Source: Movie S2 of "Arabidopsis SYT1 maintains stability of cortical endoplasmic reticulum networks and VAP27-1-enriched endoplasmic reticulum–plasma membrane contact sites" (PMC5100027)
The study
The authors examine two Arabidopsis proteins, SYT1 and VAP27-1, that tether the endoplasmic reticulum (ER) to the plasma membrane, using live confocal imaging, immunolabelling, photobleaching and a SYT1 null mutant.

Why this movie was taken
To view both proteins together in living cells. By the title card, SYT1-GFP (native SYT1 promoter) is shown green and VAP27-1-YFP (35S promoter) is shown red; yellow or orange means both signals at the same pixels. If the match is right, these are Nicotiana benthamiana leaf epidermal cells transiently expressing both constructs, imaged about 2 days after Agrobacterium infiltration. No drug or mutant is indicated on the card. The file opens with a text card and may contain more than one clip; the last frame is a single merged panel with a 2 µm scale bar. Frame interval and real time are not given.

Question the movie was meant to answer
Where are SYT1 and VAP27-1 relative to each other in the cell, and how does each signal behave over time?

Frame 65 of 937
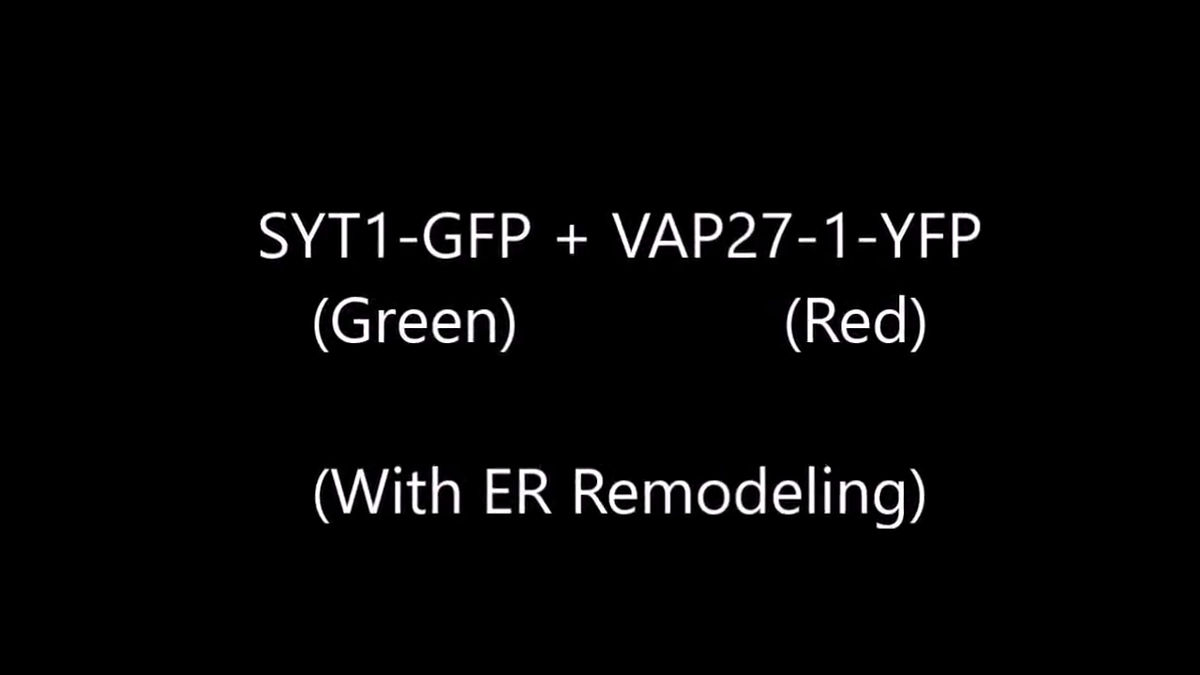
The system is the cortical ER of a plant epidermal cell, probably *N. benthamiana* leaf, where a thin layer of cytoplasm is pressed between vacuole and plasma membrane. Here the ER forms tubules joined at three-way junctions, with flat cisternae between some of them. In other work, myosins pulling along actin constantly extend, slide and fuse these tubules, while small ER–plasma membrane contact sites stay nearly still and hold the network to the cell surface.

Both labelled proteins are anchored in the ER membrane and reach toward the plasma membrane by different means. SYT1 carries C2 domains that bind anionic plasma membrane lipids, some in a calcium-dependent way. VAP27-1 has a cytosolic MSP domain and works with NET3C and the cytoskeleton. The movie can test whether they share contact sites or occupy separate ones, and whether each stays put while the ER moves. VAP27-1 is driven by 35S, so excess protein may also mark the general ER; GFP and YFP spectra overlap, so apparent coincidence needs care.

No cell is visible yet. The card names the two fusions and adds "With ER Remodeling", which tells us the authors chose a moving network, but the state of the ER and its tethers cannot yet be judged.

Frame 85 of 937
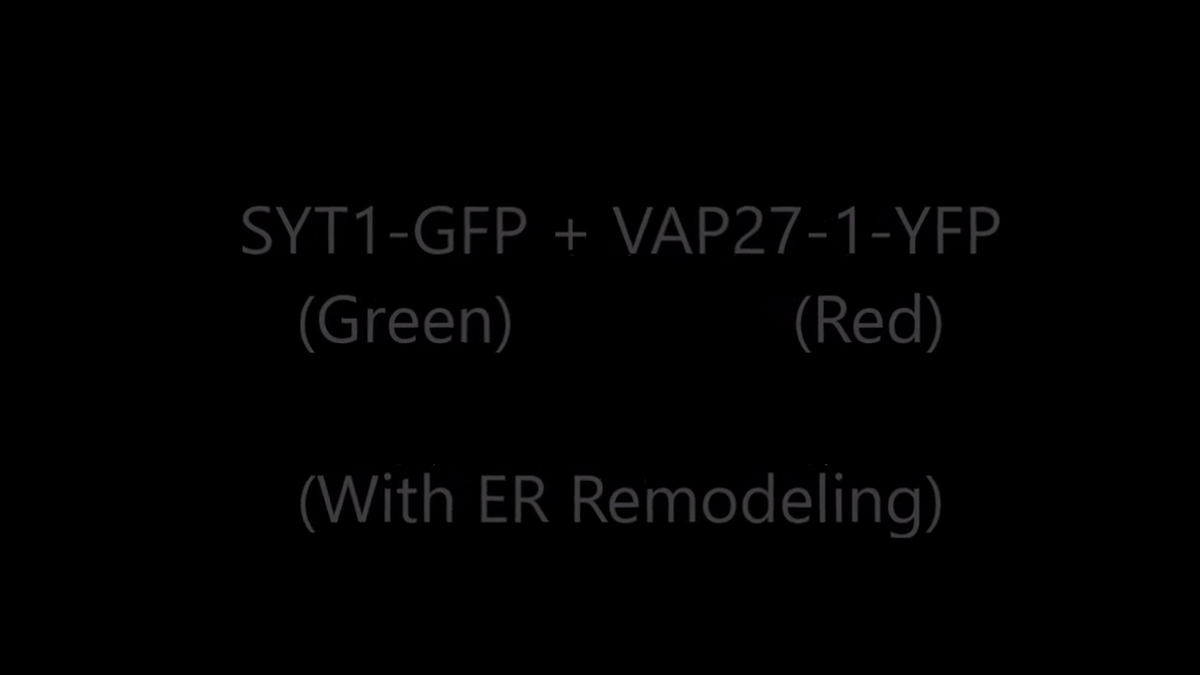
No cell has come into view yet: only the title card is fading out, so SYT1, VAP27-1 and the ER network have shown nothing over this interval, and the dimming says nothing about either fusion protein.

Once the cortex appears, the useful test is to follow individual spots against the tubules around them. If a SYT1 or VAP27-1 spot marks a real ER–plasma membrane tether, it should hold its place while neighbouring tubules slide, grow or retract, and tubules may pivot or stop at it. If a signal instead travels with the tubules, that protein is probably free in the ER membrane, which is most likely for part of the 35S-driven VAP27-1. Spots of the two proteins that sit side by side and stay apart as the ER rearranges would argue for separate contact sites better than a single still image could.

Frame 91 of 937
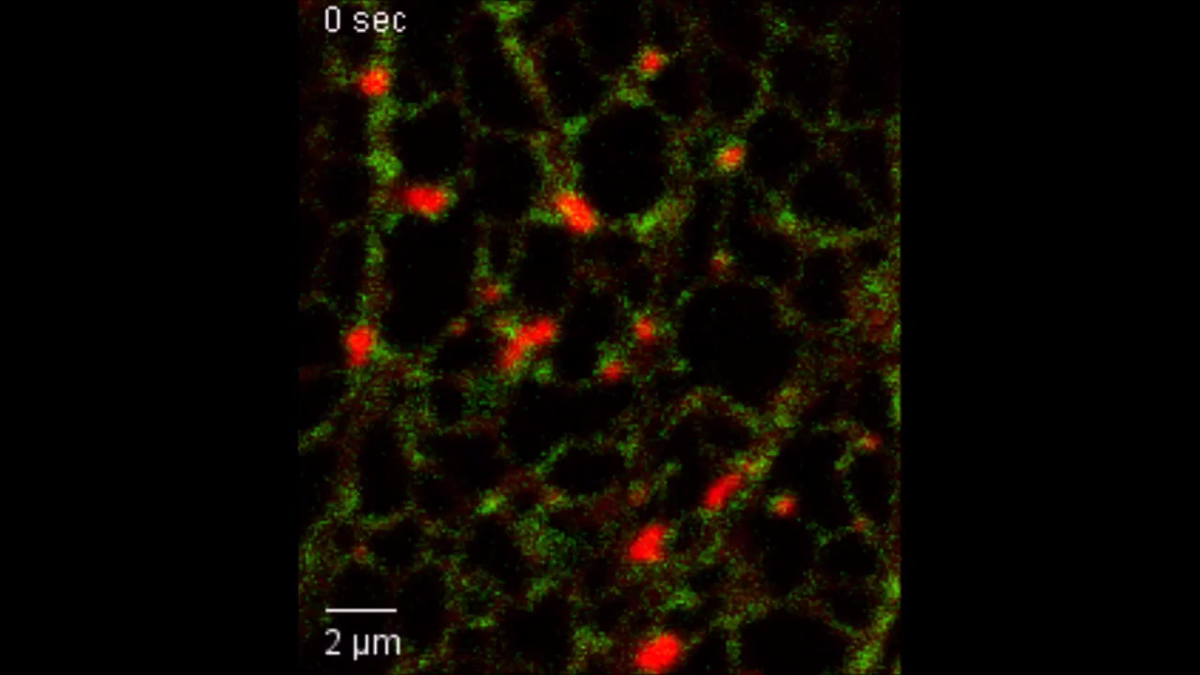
The epidermal cell's cortical ER is now in view at the movie's 0 sec, and the two tethers are distributed differently along it. SYT1 runs along most tubules and small sheets, outlining open meshes up to about 3 µm wide, with denser patches at some junctions. VAP27-1 is only faint along the same network and gathers into bright patches, roughly 0.5–1.5 µm long, seated on tubules or at junctions. This fits a small pool free in the ER membrane and a larger one held in clusters, probably ER–plasma membrane contact sites, perhaps enlarged by 35S expression.

SYT1 often lies beside or partly around a VAP27-1 patch, suggesting neighbouring domains on one continuous membrane. A few patches show mixed signal at their edges or centre, so separation is incomplete, though spectral overlap could add to this and very bright VAP27-1 could mask weak SYT1. One time point cannot show whether either protein stays put.

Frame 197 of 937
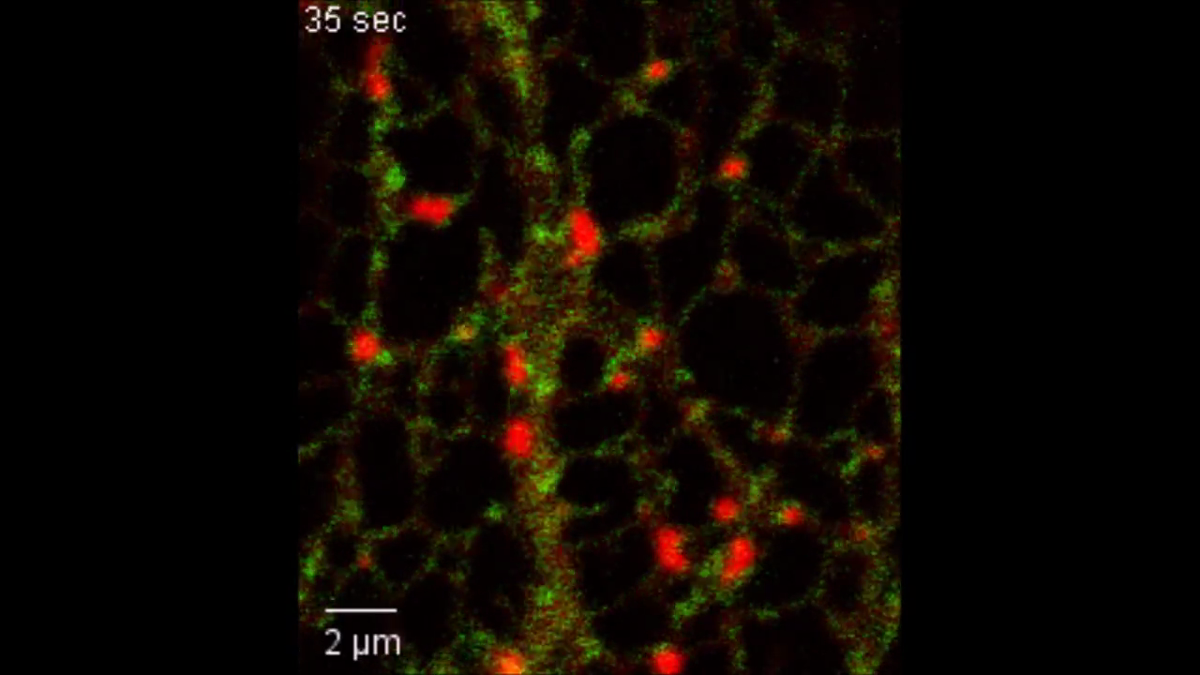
The cortical ER is being remodelled along one axis while much of the mesh around it stays put. A strand ends beside the upper VAP27-1 patch at 10 s, then extends through the central cluster; by 25–30 s it has slid clear of the upper patch and crosses the whole imaged area as a straight band about 1 µm wide, which broadens to about 2 µm by 35 s. At 30 s a mass at least 3 µm long, rich in both SYT1 and VAP27-1, lies on its upper end, and it is gone one scan later. Myosin pulling ER along an actin bundle probably drives this, carrying bulk ER with it, though strand and mass may partly have risen into focus.

VAP27-1 shows two behaviours. Most patches away from the strand hold position, as tethers should. The central cluster instead compacts, stretches along the strand by 20 s and splits by 25 s; one piece stays while the other ends about 2 µm away. Another piece appears to leave the lowest patch and travel about 3 µm along a diagonal strand. So VAP27-1 patches are not all fixed tethers: moving membrane can apparently reshape, divide or carry them.

SYT1 spreads through the new strand with faint VAP27-1, yet is somewhat weaker inside the bright pieces than at their edges, supporting neighbouring domains. The passing mass, with both proteins strong, is the exception.

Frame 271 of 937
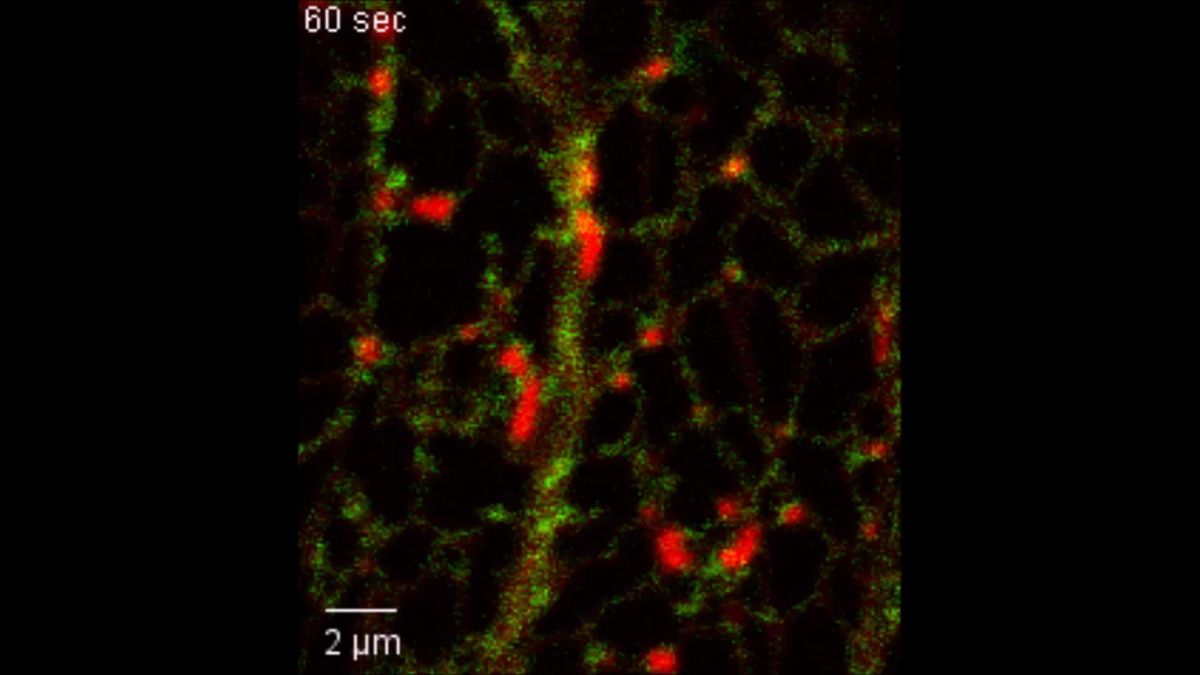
The strand of ER that had spread across the mesh now gathers into a tighter cable, narrowing from about 2 µm to under 1 µm near the central patches, while its lower end swings sideways. Shifting actin-myosin pull and sliding of membrane out of sheets would probably do this.

VAP27-1 again combines anchored and mobile clusters. The lower-right patches and the horizontal patch hold position. A fragment leaves the lower-left patch at about 40 s, covers roughly 2.5 µm along a tubule in 5 s, then settles beside the horizontal patch near dense SYT1. At 0.5 µm/s this is more like transport than diffusion within the membrane. Another spot appears on the strand by 50 s and probably moves down to the upper patch by 60 s. The two central pieces draw back until they nearly touch, so their separation was reversible.

SYT1 still fills the cable, but mixed signal grows at the upper patch's edge: SYT1-rich membrane may be pressed against VAP27-1 closer than the microscope can resolve, so exclusion is not absolute.

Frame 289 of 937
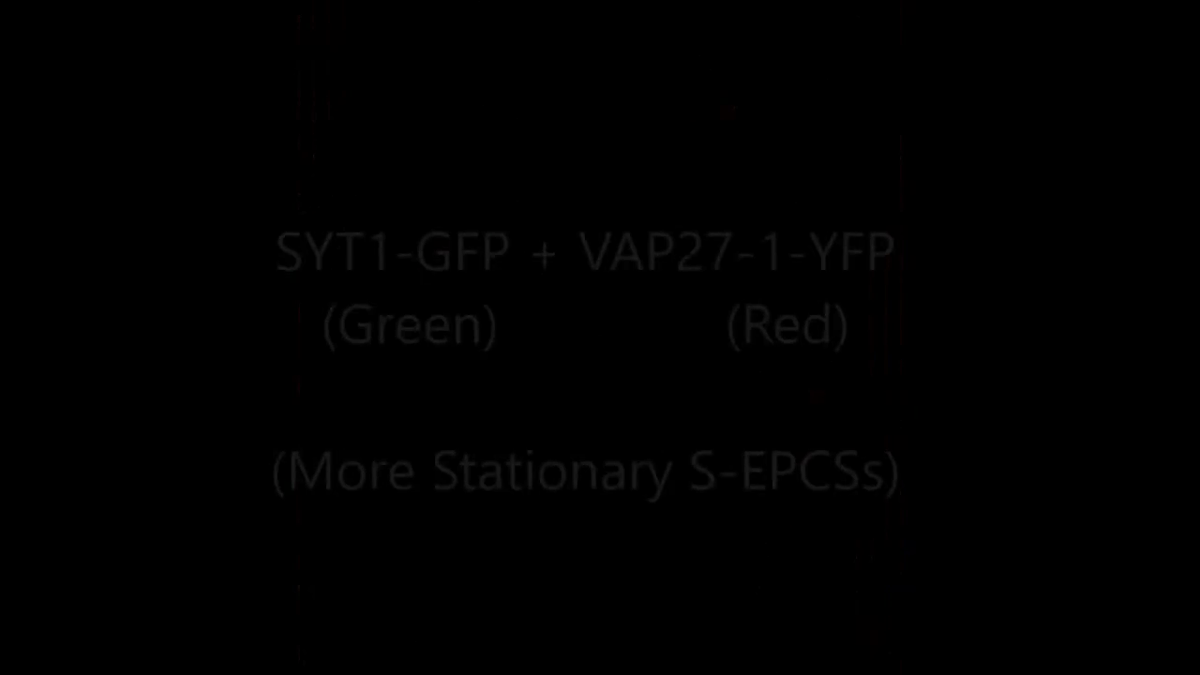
The first recording of the cortical ER ends at about 60 s and a second title card appears, so the lost signal says nothing about SYT1, VAP27-1 or the membrane carrying them.

The card names the same two fusions with "More Stationary S-EPCSs". EPCS means ER–plasma membrane contact site, and the S probably stands for SYT1. This is the authors' description, and it could mean steadier than the VAP27-1 sites or steadier than in the first clip.

The first clip left this open. SYT1 mostly lined tubules and filled the moving cable, so few discrete SYT1 spots could be followed, while some VAP27-1 clusters slid and split. If SYT1's C2 domains hold ER to plasma membrane lipids, its dense patches should keep their places while tubules and VAP27-1 clusters shift around them. If everything in the new region is quiet, stillness would say little about tethering by SYT1 itself.

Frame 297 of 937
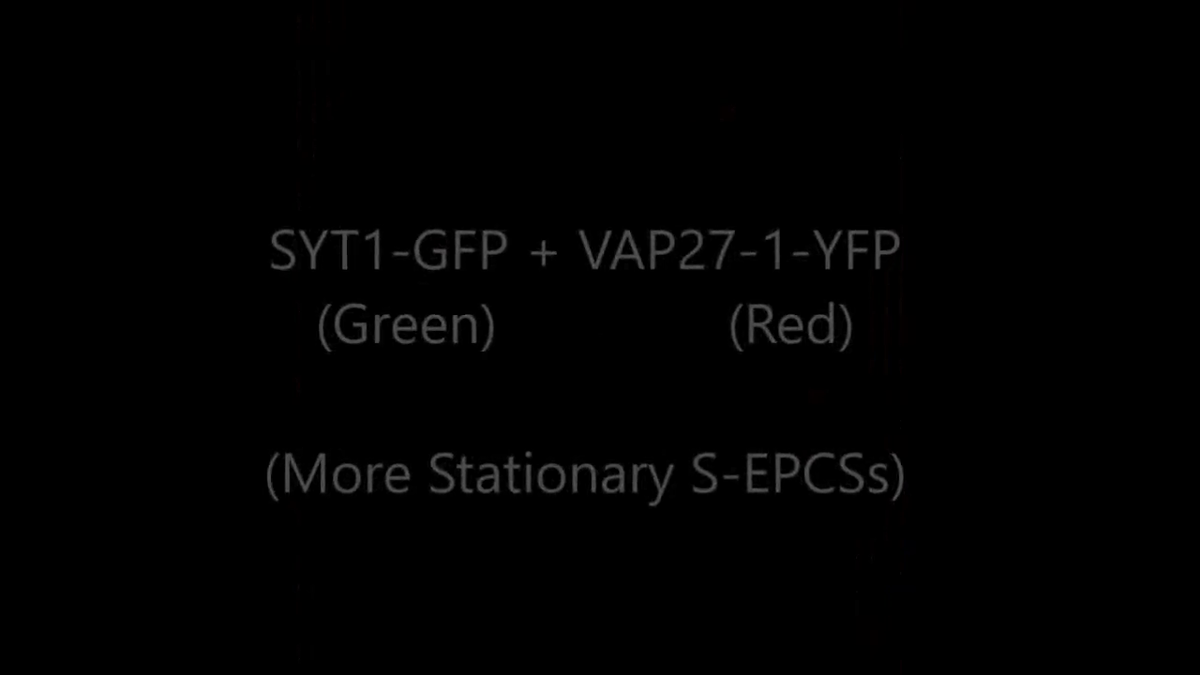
No part of the cell came into view over this interval: only the second title card brightens, so neither SYT1, VAP27-1 nor the cortical ER has shown any behaviour yet, and the card's claim of steadier S-EPCSs remains untested.

When the cortex returns, one further point will matter. SYT1 can look stationary at a contact site even if its individual molecules come and go, because a lasting patch may be a fixed platform with exchanging members. Following spots in this movie can show whether the site persists; whether the molecules within it are held would need photobleaching, which the study also used.

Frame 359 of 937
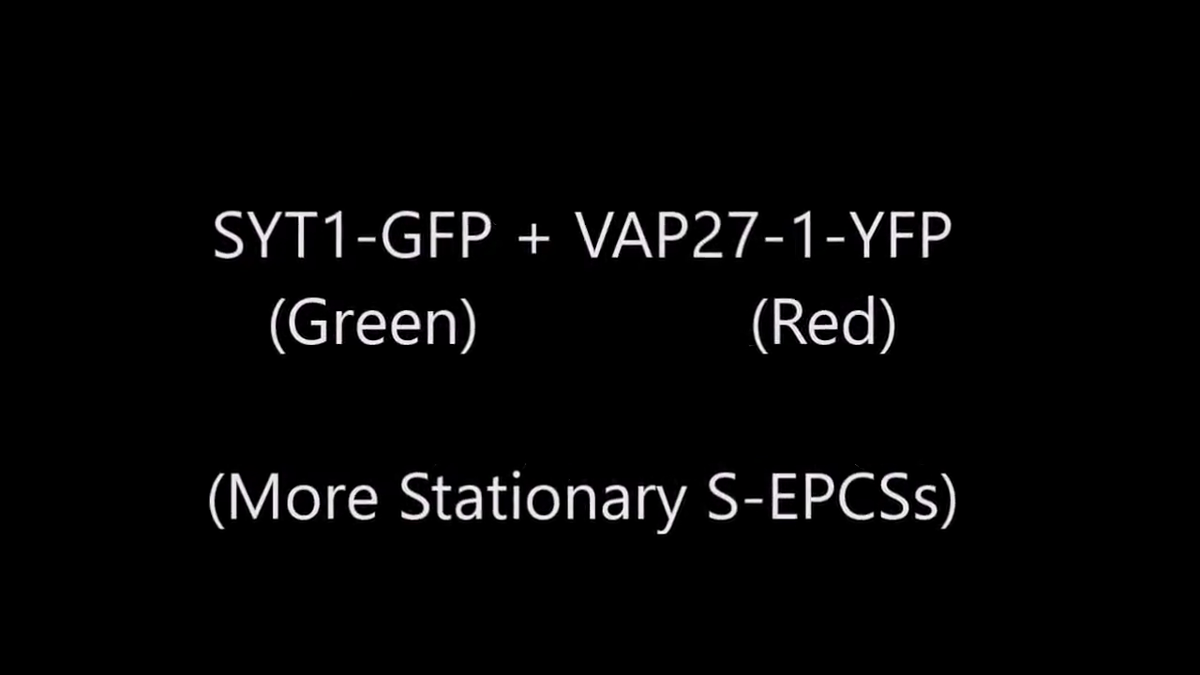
The cortical ER stays out of view throughout this interval, with only the second title card on screen, so SYT1 and VAP27-1 have shown no new behaviour and the claim of steadier S-EPCSs is still only the authors' label.

Other work does not predict clearly which kind of site should be steadier. VAP27 sites are linked through NET3C to actin and, through partner proteins, to microtubules (PMC12127668). That link is proposed to fix them at particular places in the cortex, while SYT1 sites tend to be kept out of regions where thick cortical microtubules lie against the plasma membrane, yet also depend on the cytoskeleton for delivery (PMC7337092). A VAP27-1 cluster could therefore be held by a steady cytoskeleton and pulled when it shifts, as some clusters in the first clip may have been, while SYT1 is held mainly by plasma membrane lipids. Neither actin nor microtubules are labelled here, so the coming clip can compare movement but cannot show this cause.

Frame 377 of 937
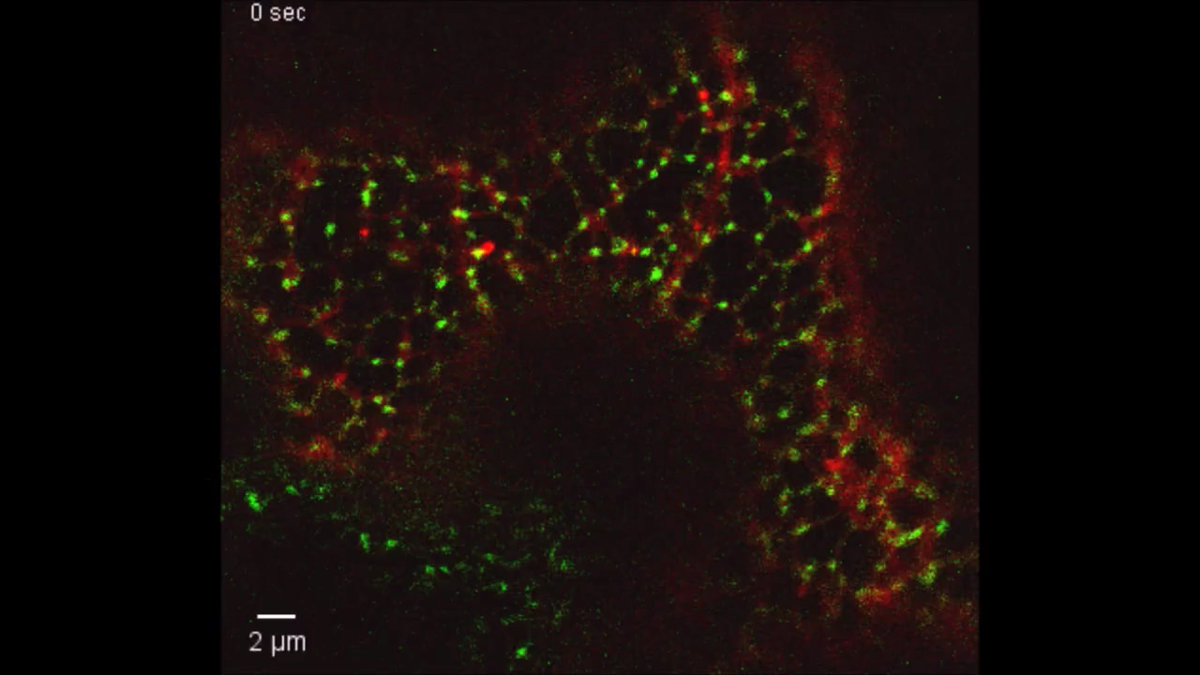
The epidermal cell's cortical ER returns in a new, wider region at 0 sec, and here SYT1 is concentrated into many discrete spots, about 0.3–0.5 µm across and so near the resolution limit, with only faint signal along tubules. The spots sit at junctions and along tubules around meshes roughly 1-3 µm wide, as expected for SYT1 contact sites, and can now be followed singly. Different expression levels or ER states could explain the contrast with the first clip.

VAP27-1 marks the network faintly, thick strands more strongly, and only a few bright spots. One bright cluster abuts a SYT1-rich spot and mixes at the edge, again suggesting neighbouring domains. Most of the brightest clusters lie about 0.5–1.5 µm from the nearest SYT1 peak, but about half of the weaker local VAP27-1 maxima fall on SYT1 spots, so separation is clear only for the strongest clusters. Where SYT1 is scarce, the diffuse VAP27-1 is probably general ER slightly below the cortex.

At lower left, SYT1 spots carry very little VAP27-1, probably in a neighbouring cell with little of that construct. Their weak YFP-channel signal is about a fifth of their SYT1 signal, which limits GFP spillover to that level. Spillover could thus account for roughly half of the VAP27-1 seen at SYT1 spots in the main cell, but not all of it. Movement remains untested.

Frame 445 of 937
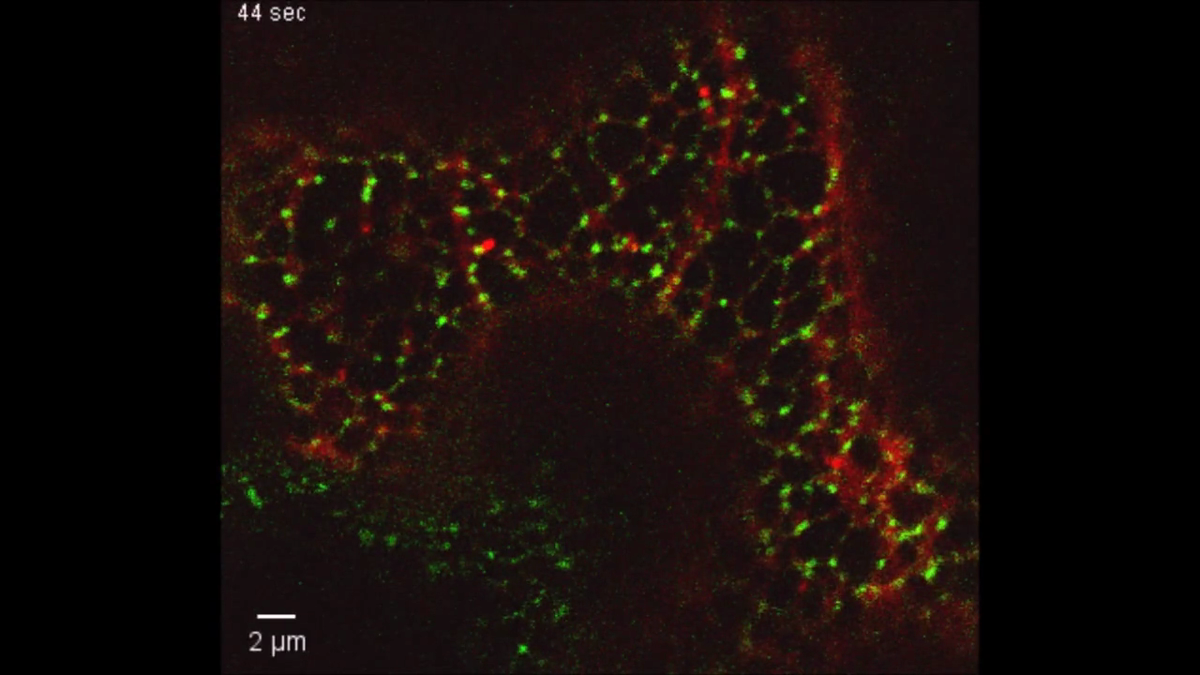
SYT1-rich contact sites now behave as anchors: between 0 and 44 s nearly all bright spots hold position to within 0.3 µm while thin tubules around them change. Beside the right-hand thick strand, rounded meshes give way to narrower ones with straighter diagonals between SYT1 spots. Tension or sliding of ER between fixed points would produce this, and it supports the card's "more stationary" label.

Brightness is less reliable than position here. SYT1 and VAP27-1 inside the left-hand mesh fade together while both sharpen along the right-hand side, as a slow focus drift across curved cortex would do. A SYT1 spot that becomes clear on a right-hand diagonal tubule, and another that fades on the edge of a large mesh, fit this drift as well as recruitment or loss of protein, and part of the tubule straightening may be sharpening too.

The brightest VAP27-1 clusters are just as still, and the one touching SYT1 keeps its neighbour throughout. So persistent adjacency is supported, but greater stability of SYT1 over VAP27-1 is not yet shown here. Scans 11 s apart could also miss fast excursions.

